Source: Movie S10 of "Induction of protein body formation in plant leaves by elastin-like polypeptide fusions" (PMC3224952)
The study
The authors make Nicotiana benthamiana leaves produce green fluorescent protein (GFP), with or without an elastin-like polypeptide (ELP) tag, by infiltrating the leaves with Agrobacterium. They send the protein to different cell compartments and study where it goes, how much accumulates and how it behaves.

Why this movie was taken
It is one of the fluorescence recovery after photobleaching (FRAP) experiments. The leaf cells express pPGEK, a GFP-ELP fusion with a secretory signal peptide and a KDEL endoplasmic reticulum retention signal. Green is the GFP of this fusion; there is no second marker. The authors call the round green structures protein bodies. The white circle marks the region chosen for bleaching, which covers six neighbouring bodies. Single panel, confocal time-lapse, 117 frames over 4 min 15 s (about 2.2 s apart). Scale bar 5 µm. The moment of bleaching is not stated, and no clock is printed.

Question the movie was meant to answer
After GFP is bleached in a group of these bodies, what happens to the fluorescence inside the circle over time, and does the fusion protein exchange between the bodies and the rest of the cell?

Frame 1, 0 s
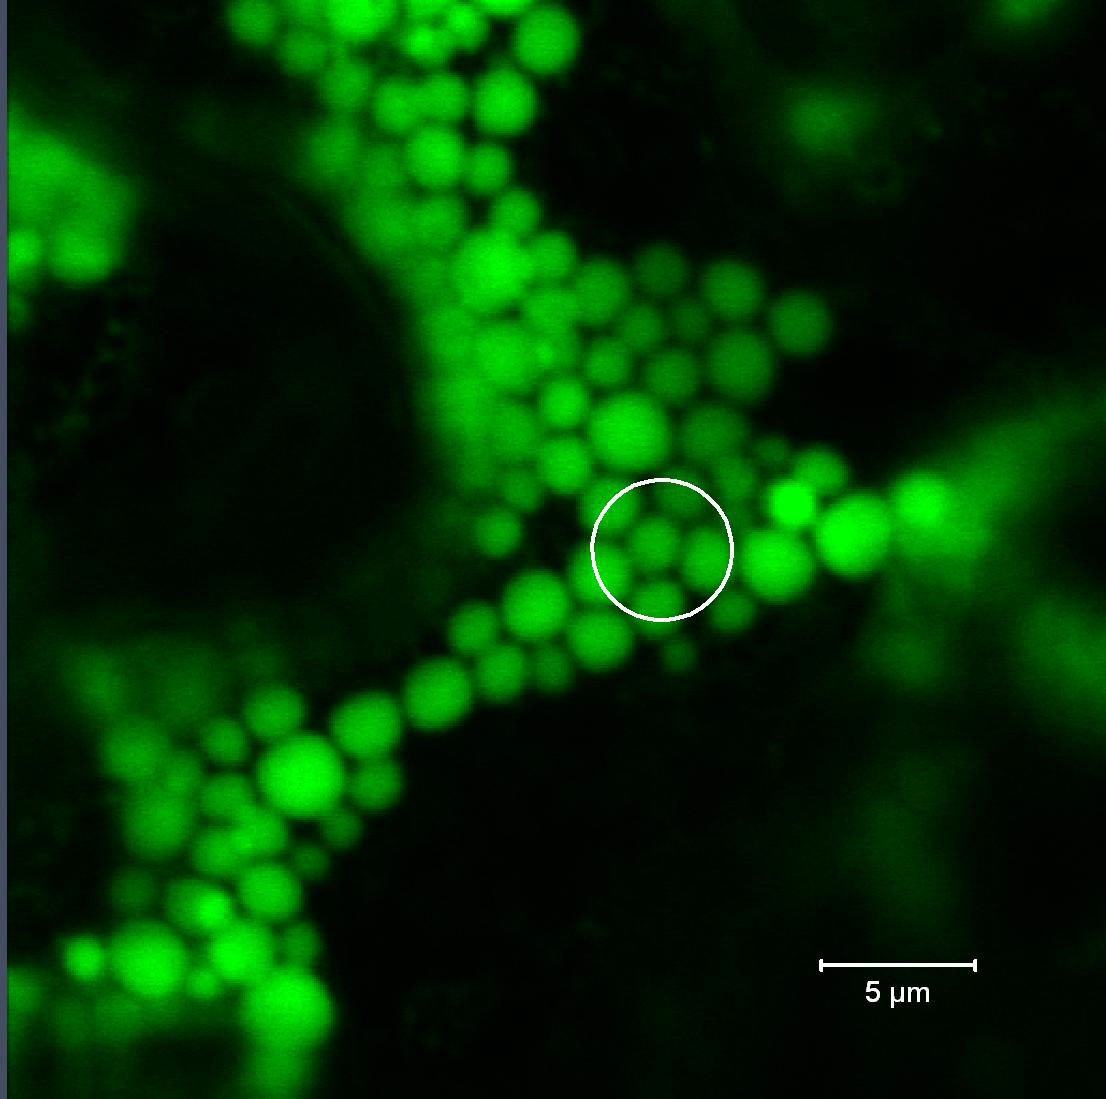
These Nicotiana benthamiana leaf cells make a GFP-ELP fusion that its signal peptide sends into the endoplasmic reticulum (ER), where KDEL-bearing proteins that escape to the Golgi are normally returned. In other work, ELP fusions concentrated in the ER gather into protein bodies surrounded by ER membrane (PMC4876836), probably because the hydrophobic ELP repeats associate with one another.

Here the fusion fills dozens of round bodies, roughly 1 to 3 µm across, crowded into bands and clusters. The bands probably follow thin cytoplasm pressed around vacuoles, which would explain most of the large dark areas; the rounded, faintly hazy one beside the cluster could also be a nucleus, though no marker identifies them. Each body glows throughout rather than as a rim, so the fusion occupies its interior. No ER resolves between the bodies, but a very faint mesh in dark pockets beside the clusters may be ER holding far less fusion.

The bodies in the circle still fluoresce, as brightly as several outside it, so bleaching has probably not happened yet. Their differences in brightness may reflect protein content or depth relative to the focal plane. Bleaching will destroy the fluorescence of GFP without removing the protein. Recovery would then need unbleached fusion to enter, through ER connections or between touching bodies; lasting darkness would mean little exchange on this timescale. Bodies cut by the circle's edge could also show mixing within a single body.

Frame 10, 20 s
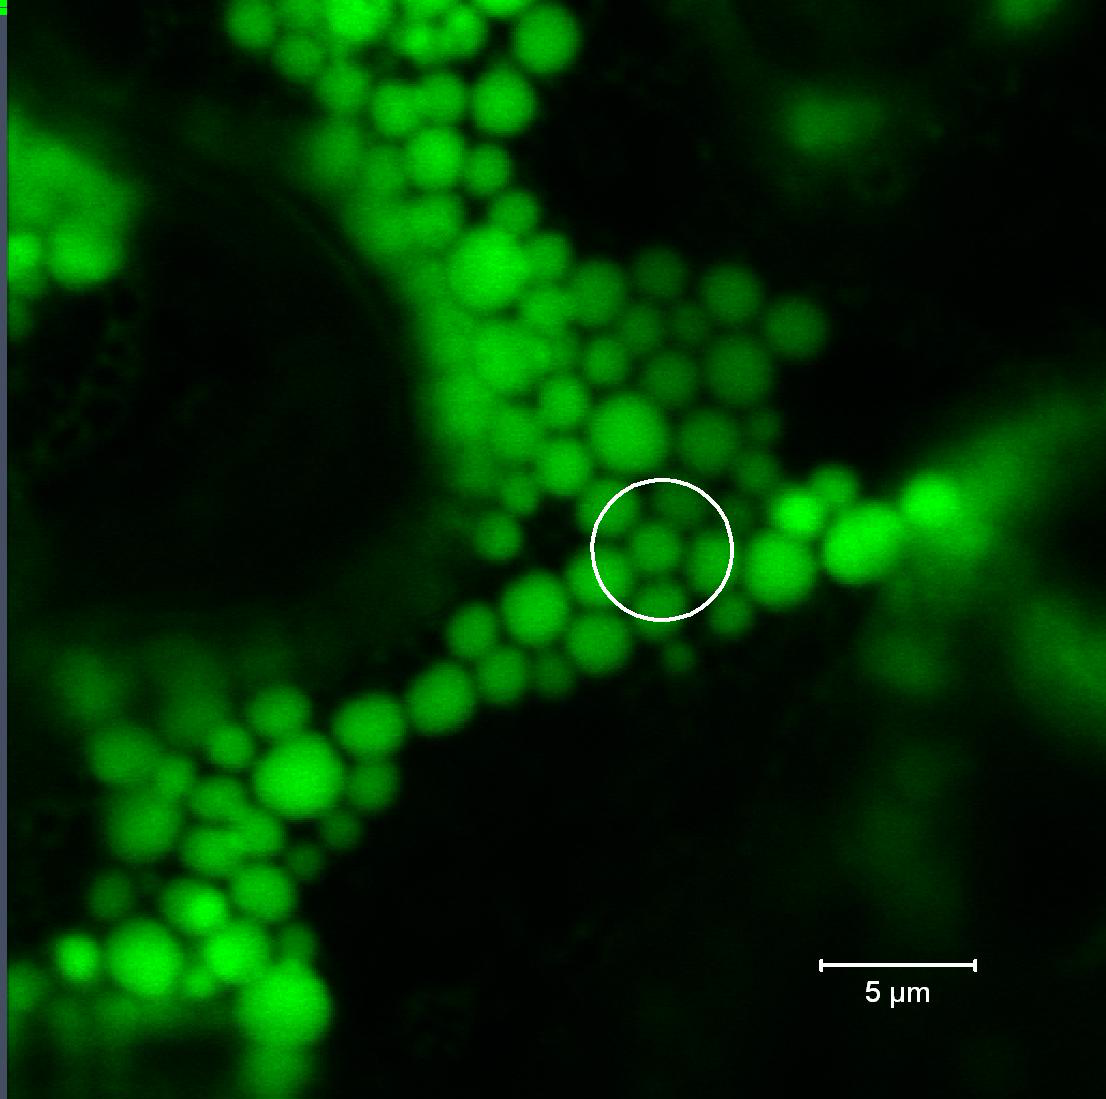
The circled bodies have still not been bleached: they keep most of their GFP-ELP fluorescence. They dim by about 15% over these 20 s, and so do unbleached bodies right next to the circle, while distant clusters lose only about 2 to 6%. Imaging bleaching alone should be more even, so a slight local focus change probably adds to it. This is the baseline for judging later loss and recovery.

Meanwhile the cell slowly rearranges its bodies. The bright ones beside the circle and several in the distant lower cluster shift by a few tenths of a micrometre, while small dim bodies just above the circle change places by up to about 1 µm. The circled group itself barely moves. Because neighbours move in different directions, the cytoplasm is shifting locally rather than the whole leaf drifting. In other plant cells, actin-myosin streaming carries organelles at micrometres per second; crowding probably holds these bodies back here, though the movie does not test that.

The bodies stay round and separate even where they touch, with no clear fusion. Touching therefore does not readily merge them over 20 s, but unbleached neighbours could later drift into the circle and mimic recovery.

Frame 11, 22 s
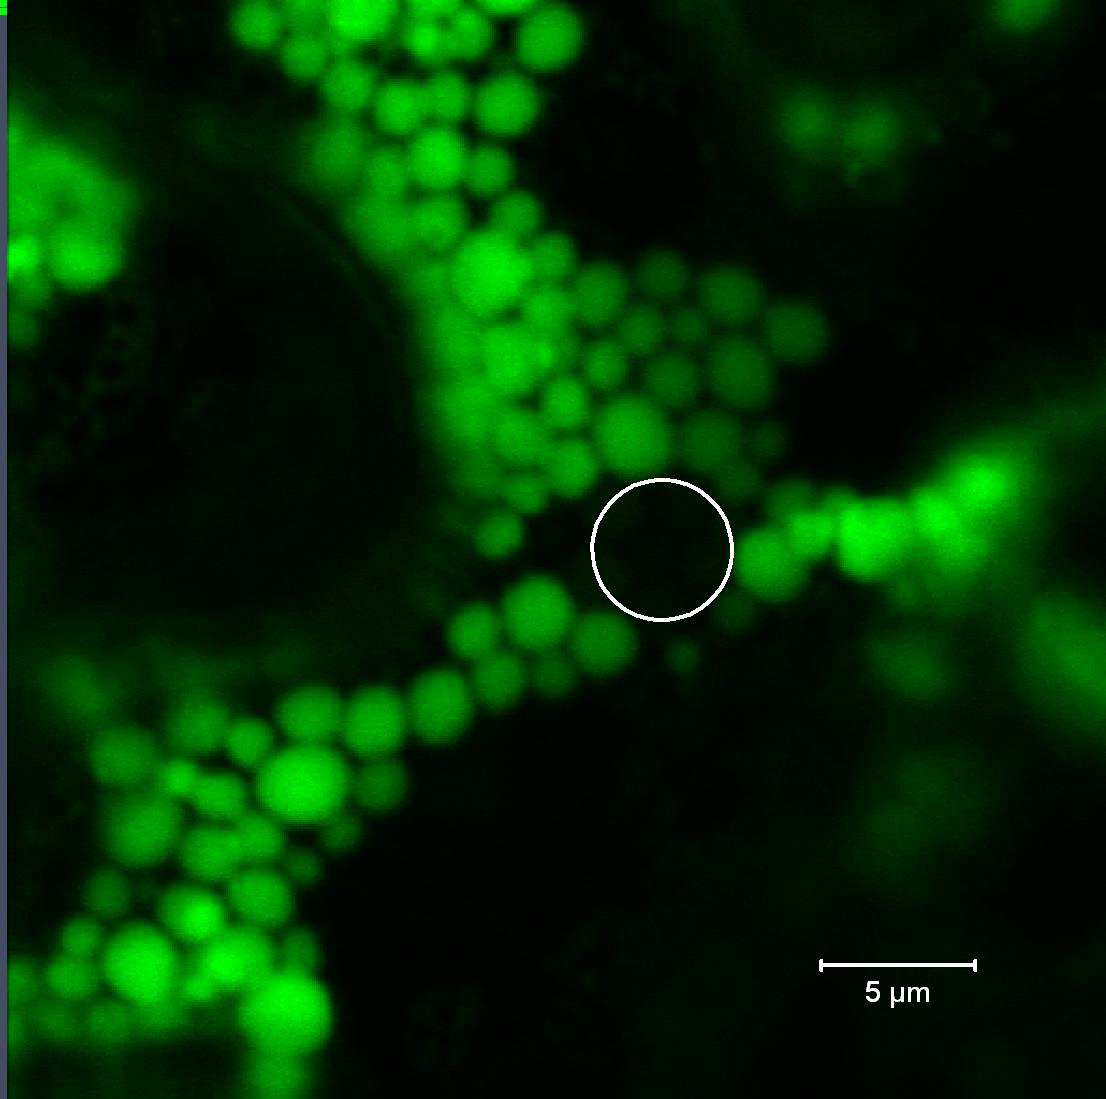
The bleaching laser has now destroyed most of the GFP fluorescence of the circled protein bodies, which fall to about 8% of their level just before. The bodies themselves should still be there, holding non-fluorescent fusion protein.

The loss follows whole bodies rather than the circle's outline. The two bodies cut by its left edge are as dark in their outer halves as inside. This suggests that the fusion moves freely inside each body, so all of it passed through the beam during bleaching; in another movie of this study, bleaching one small spot likewise darkens a whole large body. Neighbours keep most of their fluorescence, but not all: bodies beside the circle lose roughly 20 to 35%, a small one at its lower right more than half, those 5 to 7 µm from its centre about 10%, and distant ones nothing. Stray laser light, or fusion already exchanging during bleaching, could produce this gradient.

The bright bodies to the right and parts of the lower cluster have rearranged noticeably in one step, so bleaching probably took longer than the nominal 2 s. No recovery can be judged yet.

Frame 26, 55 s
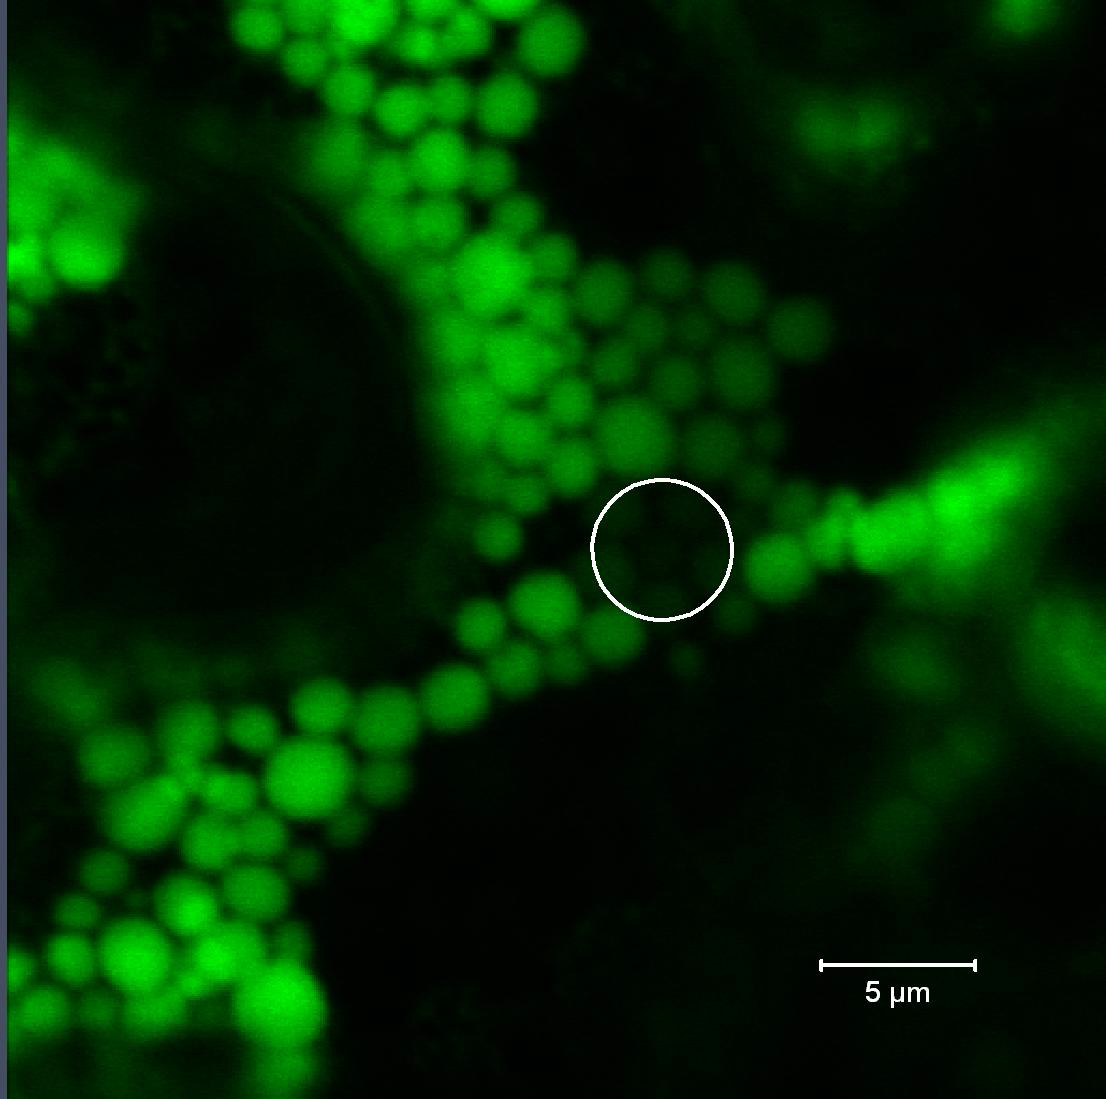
The bleached protein bodies are beginning to regain a little GFP fluorescence: faint round shapes are now just discernible inside the circle, where almost nothing showed at 22 s. This supports the idea that bleaching left the bodies in place, still packed with dark fusion protein. The signal remains far below that of unbleached neighbours, so any exchange over these 33 s is small.

No bright body has entered the circle. The chain below left creeps up to about 0.5 µm toward it, while the bright body on the right edges away, so drifting neighbours do not explain the faint return. Unbleached fusion is probably entering from outside, perhaps through ER connections too dim to see, but some bleached GFP may also be regaining fluorescence by itself. New synthesis is less likely, because GFP needs minutes or longer to fold and mature.

Elsewhere, bodies in the lower cluster jostle and overlap without a convincing fusion.

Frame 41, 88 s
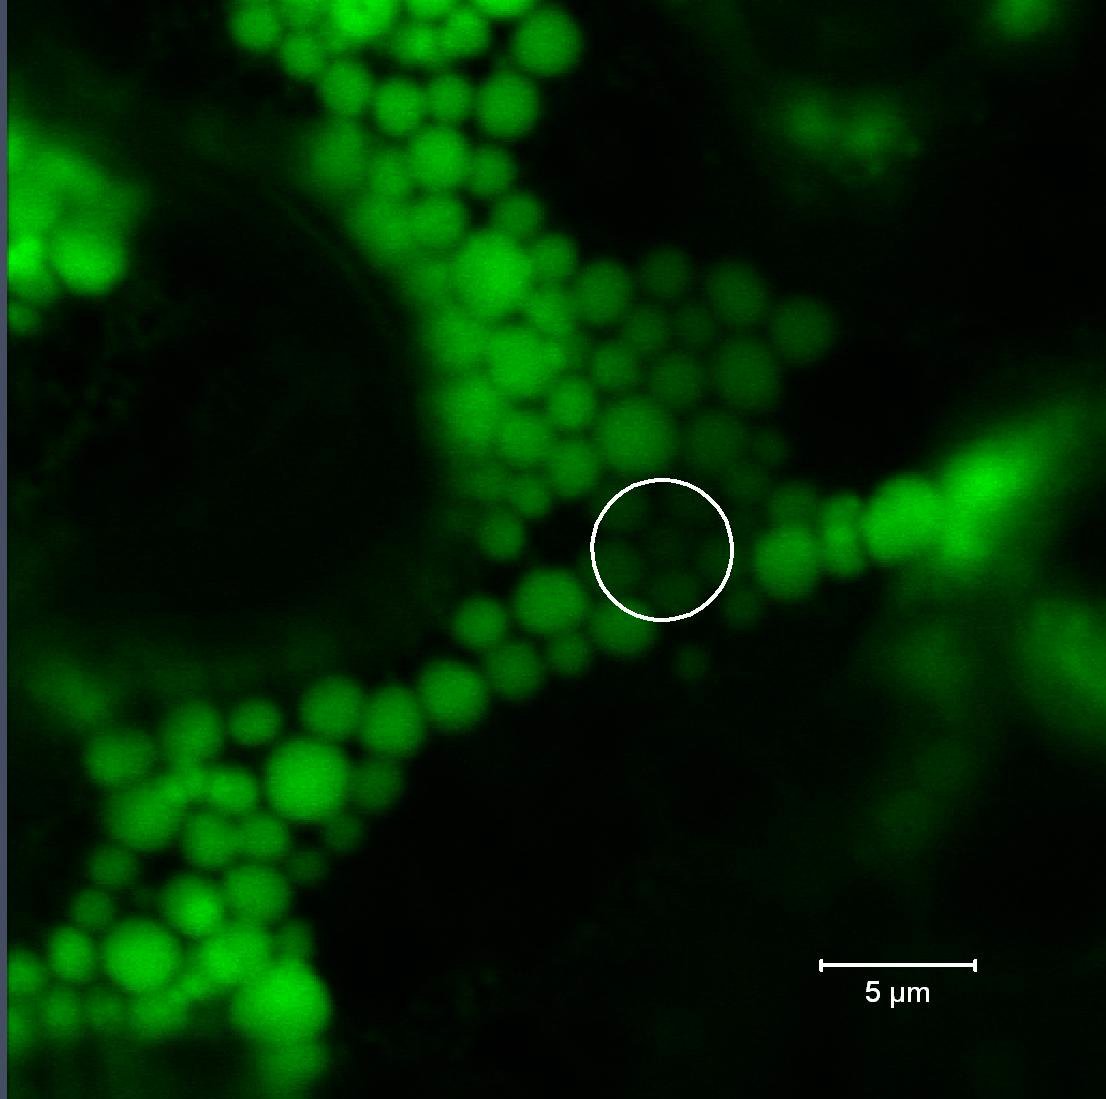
The bleached protein bodies keep regaining GFP fluorescence, slowly but steadily. On average they rise from about 18% of their pre-bleach level at 55 s to 27%, while distant unbleached clusters fade by about 8%; yet after more than a minute they remain darker than most unbleached neighbours. The return shows in separate bodies, with no bright front crossing the group, but the central body, which touches mainly other bleached bodies, lags at about 18% while the five around it reach 27 to 30%. This fits unbleached fusion reaching the outer bodies first and mixing inside each one, probably through the ER or through contacts, although haze from bright neighbours could exaggerate the lag. In other cells, reversible dimming of GFP acts within seconds (PMC4169462), so a rise still continuing after a minute makes it unlikely as the whole explanation.

Streaming now complicates the measurement: the unbleached body below left shifts about 0.3 µm and reaches slightly further into the circle's lower edge. It would raise the circle's average signal without any exchange, but cannot readily explain the bodies reappearing farther inside. In the lower cluster, bodies jostle without clear fusion.

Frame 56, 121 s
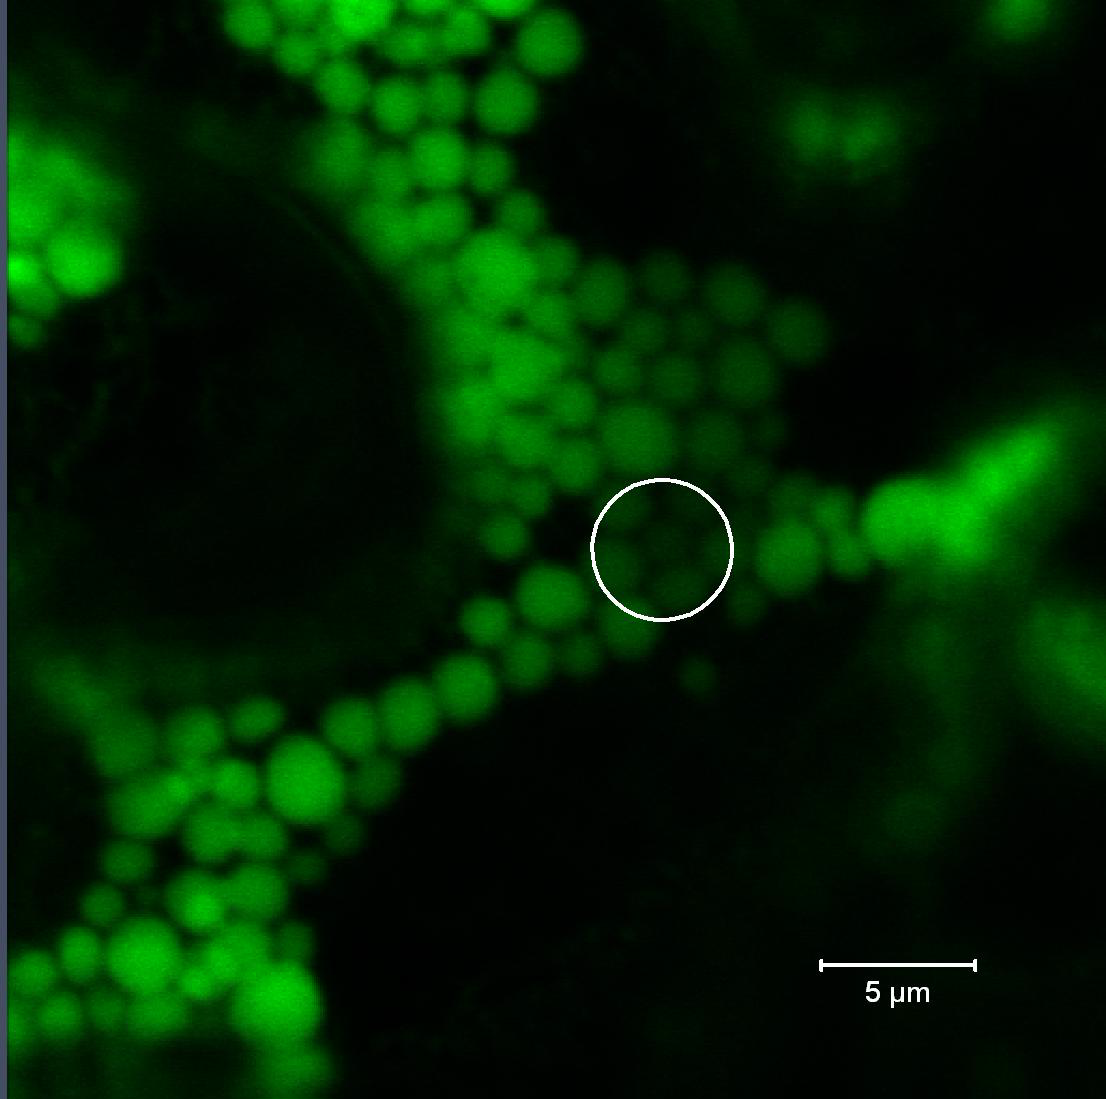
The bleached protein bodies continue to regain GFP fluorescence, from about 27% to 30% of their pre-bleach level. That looks like a near-standstill by eye, but distant unbleached clusters lose about 8% to imaging over the same 33 s; allowing for that, the bleached bodies rise from roughly 31% to 39%, close to the earlier pace. Unbleached fusion is therefore probably still entering, and repeated imaging hides much of the gain. The central body, surrounded mainly by bleached neighbours, remains the dimmest for its starting level, as expected if the supply comes from outside the group.

The unbleached body at the circle's lower edge, which touches the bleached group, loses about a fifth of its fluorescence, more than the distant clusters. It may be giving fusion to its bleached neighbours, but a focus change could do the same.

The cytoplasm keeps moving: parts of the chain below left slide roughly 0.4 to 0.5 µm toward the circle, while the body at the lower edge hardly moves. Right of the circle, two small bodies that overlapped draw out into distinct centres about 1.6 µm apart, still in contact, showing that close contact need not mean fusion.

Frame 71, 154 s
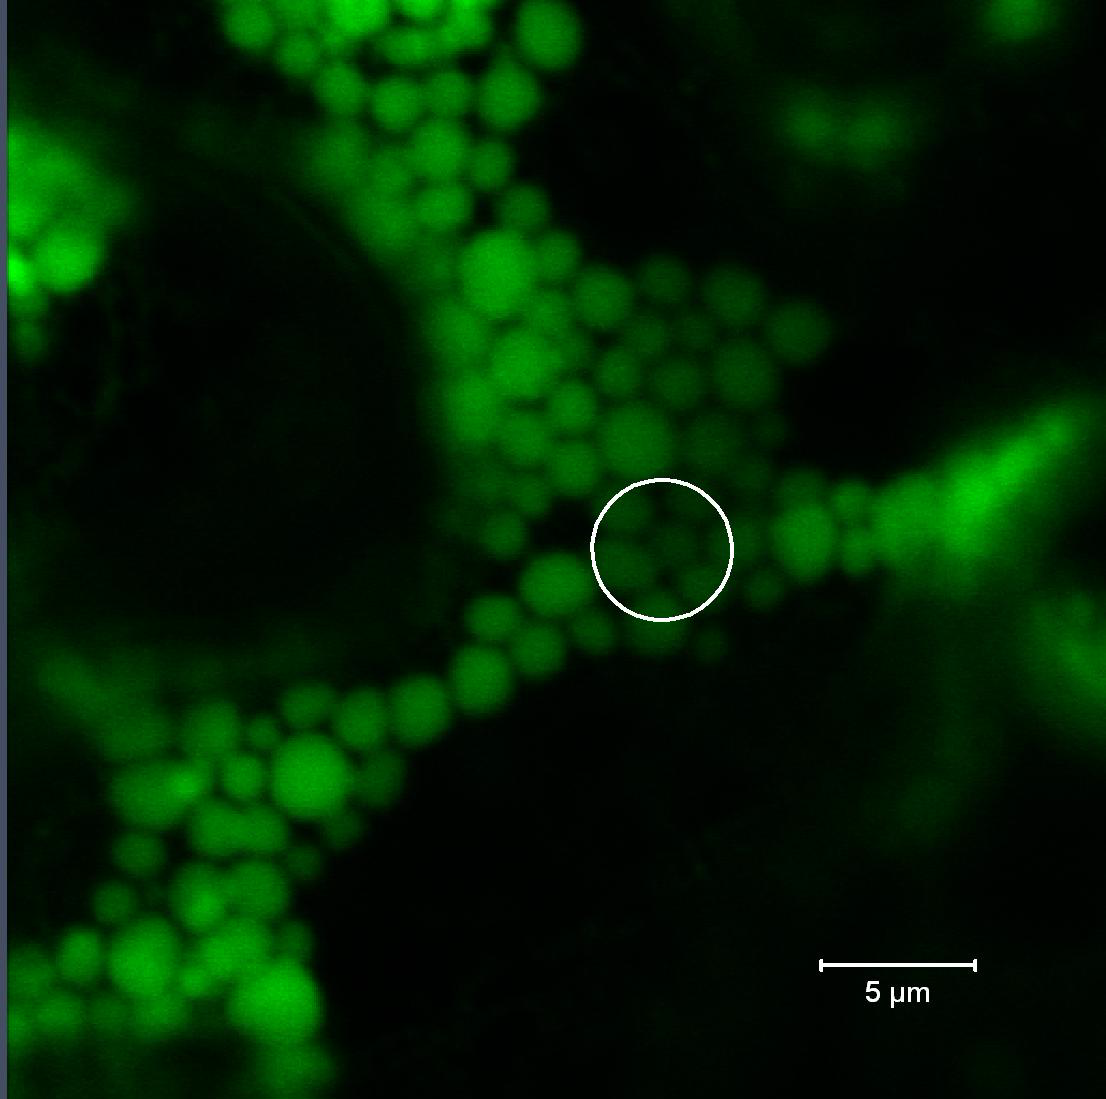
The bleached protein bodies regain more GFP fluorescence, gradually rather than in a jump, from about 30% to 36% of their pre-bleach level, or roughly 39% to 50% once the fading of distant clusters is allowed for. Most of them now stand out as separate dim discs with darker gaps between them, while bright bodies outside the circle have dimmed. A gain still continuing about two minutes after bleaching favours slow entry of unbleached fusion, probably through the ER, over reversible GFP recovery. Slightly sharper focus could explain part of it, since dim bodies just above also look crisper. The central body brightens too but stays behind the others.

The strand of cytoplasm is shifting along its length: the chain below left slides about 0.5 µm toward the circle, the bright body on the right moves about 0.7 µm away, and two bleached bodies, the lowest and the one on the right, move 0.5 to 0.7 µm the same way, the latter reaching the circle's edge. An unbleached chain body slides about 0.9 µm along the lower edge into the place the lowest bleached body left. It is now hardly brighter than the bleached bodies beside it, so it adds little false recovery. A small dim body rises about 1 µm toward the circle.

